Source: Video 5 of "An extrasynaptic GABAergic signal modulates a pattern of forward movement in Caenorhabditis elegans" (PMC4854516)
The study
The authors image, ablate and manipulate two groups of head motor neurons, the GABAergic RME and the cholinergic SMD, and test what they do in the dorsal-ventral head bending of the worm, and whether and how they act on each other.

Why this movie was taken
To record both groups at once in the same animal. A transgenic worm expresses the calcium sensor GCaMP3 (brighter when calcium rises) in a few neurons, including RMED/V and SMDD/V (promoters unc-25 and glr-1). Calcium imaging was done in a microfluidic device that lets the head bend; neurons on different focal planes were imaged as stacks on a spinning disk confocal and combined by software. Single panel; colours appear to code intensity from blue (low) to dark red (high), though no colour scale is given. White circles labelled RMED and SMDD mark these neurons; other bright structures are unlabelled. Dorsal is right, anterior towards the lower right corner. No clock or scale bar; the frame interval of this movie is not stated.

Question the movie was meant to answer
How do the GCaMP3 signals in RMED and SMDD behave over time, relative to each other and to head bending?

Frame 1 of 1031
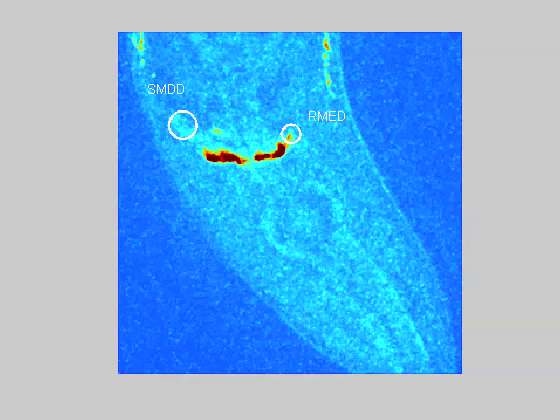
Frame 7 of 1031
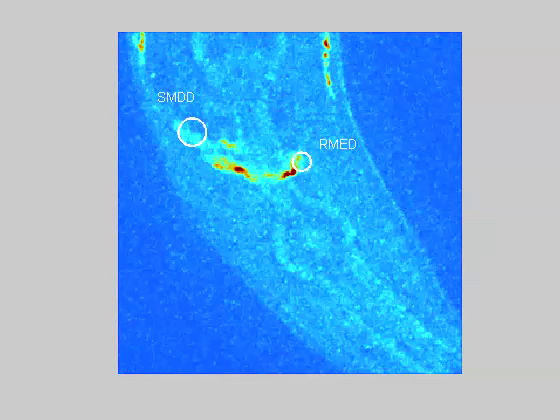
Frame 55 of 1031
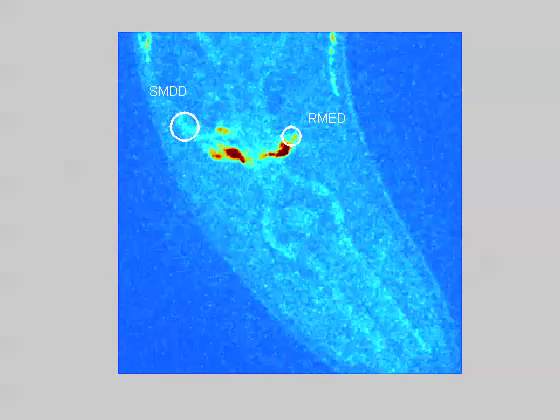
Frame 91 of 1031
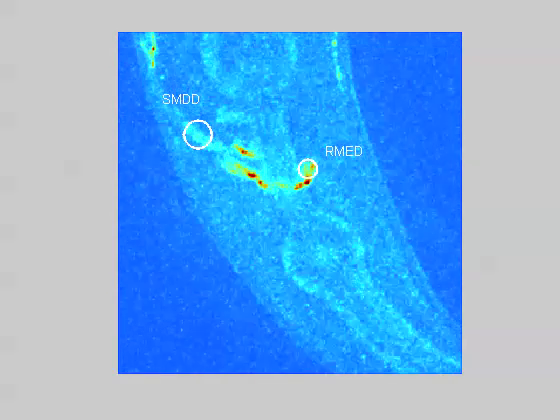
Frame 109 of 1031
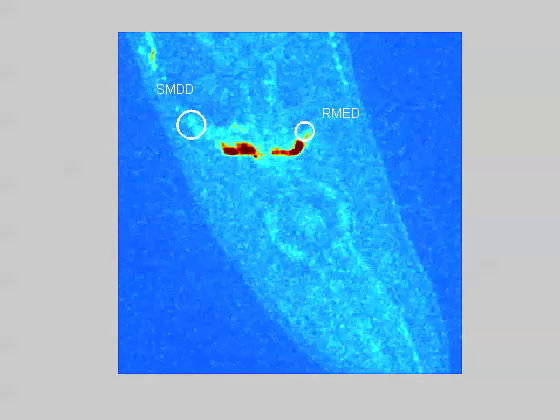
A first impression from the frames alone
RMED's link to dorsal bending switches on and off in a block that matches a steady neck. Seen: the deep dorsal bends near 30 and 89-91 give only modest RMED signal, while shallower dorsal swings from 328 to 883 saturate it; after about 900 full responses disappear again. In the middle block both somata stay almost in place while the head swings, whereas the neck slides in the early and late blocks. Inference: a behavioural state (head swinging on a stationary neck versus body translation) may gate RMED or its input. Strong alternative: the separate ventral strand and sharp pharynx appear mainly in the early and late blocks (7, 30, 91, 148, 206-274, 922-1030) and are missing for most of the middle, so the worm may have rolled or changed depth, which alone could lower RMED signal.

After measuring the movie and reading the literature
Dorsal head neurons work in only one block
In this one worm, two neurons that light up when the head bends to the back side did so at all 17 dorsal swings of a three-minute stretch of regular head swinging and at none of the three dorsally bent episodes before and after it, while the belly-side part of the circuit kept cycling; the paper already plots this silence without discussing it.

What cannot be tested comes first: this is one worm, without a red marker, whose body movement is out of view. The dorsally bent episodes outside the active block number three, and only one is a clean test.

RMED and SMDD should light up when the head bends dorsally. In frames 320-900 RMED did so in 17 of 17 dorsal episodes; before and after, in 0 of 2 and 0 of 1. At equal edge shift (35-40 px) it reads 0.46 early and 0.76 in the middle. Of the silent episodes, one began before the movie, one is weak, and one (905-937) starts with a fast swing like those in the middle. The first reader's observation holds.

Two additions change its meaning. SMDD is silent in the same blocks (0, 17, 0 peaks), so the loss is not special to RMED. The ventral half of the ring still cycles (4, 19, 5 peaks). The dorsal pair drops out while ventral-phase activity goes on.

Some measurements speak against a gain switch. Fast bending is rarer outside the block, and RMED sags during held bends, so a cell that follows brief swings could explain the long early silence. A separate ventral strand appears in half of early and late frames and never in the middle, bulb contrast drops late, and the dorsal ring half is dim late, so tilt or focus may contribute. Resting RMED is similar throughout (0.41-0.46). Steadiness of the neck as the gate is not supported: frames 181-240 are steady but silent, though without a dorsal swing, and Video 4 responds while its neck moves, by rough tracking.

The paper already shows the block. Fig. 3B matches this movie, 18 peaks within 2.2 s if the file spans 300 s, flat before about 90 s and after about 257 s. Fig. 2-S2, a GCaMP/RFP ratio in an unc-54 worm, shows RMED on in one block while RMEV cycles before and after. That ratio makes a pure focus artefact less likely as a general account. Neither is discussed in the passages found, and no bend is plotted with Fig. 3B.

Kaplan and colleagues describe SMDD-RMED and SMDV-RMEV as separate oscillators, with altered SMD activity in reversals and one-sided episodes. The movie is most likely another case of such motor-state dependence (about 60%). Seen: the block and the shared dorsal silence. Untested: the state, its cause and its generality.

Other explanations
1. RMED and SMDD follow brief active dorsal swings, not held posture, so there is no gain switch (about 25%). For: RMED sags in held bends, fast swings are rare outside the block, and the long early episode has no visible onset. Against: middle episodes with slow onset (0.96-1.28 px per sampled frame) still respond, and the fast swing at 905 does not - one event. Regressions on lagged or differenced bend trained on the middle overpredict the outer blocks (max 0.70-0.74 against 0.53 early; 0.70-0.76 against 0.58 late) but extrapolate.

2. Roll, tilt or depth change lowers the signal (about 12%). For: a separate ventral strand in 50% / 0% / 49% of frames (the detector misses frames 75-91, where it is visible); bulb contrast 0.0160 / 0.0176 / 0.0131; late the dorsal ring half is dim too (max 55 against 195). Against: RMED resting level is similar (early median 0.41, middle trough 0.45, late 0.46), though this includes neighbouring light; around 905-925 one strand is seen and RMED is silent; the ratiometric Fig. 2-S2 shows that such a block can be real calcium.

3. Misplaced circle (under 3%): circle sits at the ring tip throughout, and the authors' trace agrees.

4. Bleaching or display scaling (under 1%): RMED rises, then falls.

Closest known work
PMC7014571 (Kaplan 2020; opened) is nearest. Same: SMDD with RMED as one oscillator, antagonistic to SMDV with RMEV; SMD peaks less often, smaller and at altered phase in reversals; one-sided SMDD-only or SMDV-only oscillations in head-casts. Different: the passages read do not report SMDD and RMED silent for tens of seconds with the head dorsal while ventral activity cycles. That is all that is left as new, and it is a variant.
PMC4854516 (source; opened): Figs 3B and 2-S2 plot the blocks.
PMC8439659 (opened): some neurons follow only some instances of a turn; RMED not tested.
PMC4562599 (opened): tyramine channel LGC-55 in neck muscle, RMD and SMD suppresses head movement in escape; a possible mechanism, untested here.
PMC6325537 (opened): RIA motor calcium only partly tracks head bends.
PMC13661047 (abstract opening only): RME, SMDD and SMDV cluster separately.

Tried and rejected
Steady neck as the gate: not supported. Frames 181-240 are as steady as the middle (path 18.6 px per 60 frames against 14-25) with RMED silent, but without a dorsal swing; Video 4 RME responds while its label moves 20-40 px, with label jumps up to 20 px, so both are weak. Bulb-frame dorsal-edge angle: clipped by the panel near frame 31. Head ellipse orientation: head truncated. Two attempts at tracking Video 4 circles failed (labels share the jet yellow). Two-strand detector misses frames 75-91. Fig. 3B was read by hand, choosing peaks with the movie peaks already known. The ring mixes RMED, RMEV, SMD and other glr-1 processes: early, its dorsal and ventral halves brighten together (r 0.90), so ring signals are not assigned to single cells.

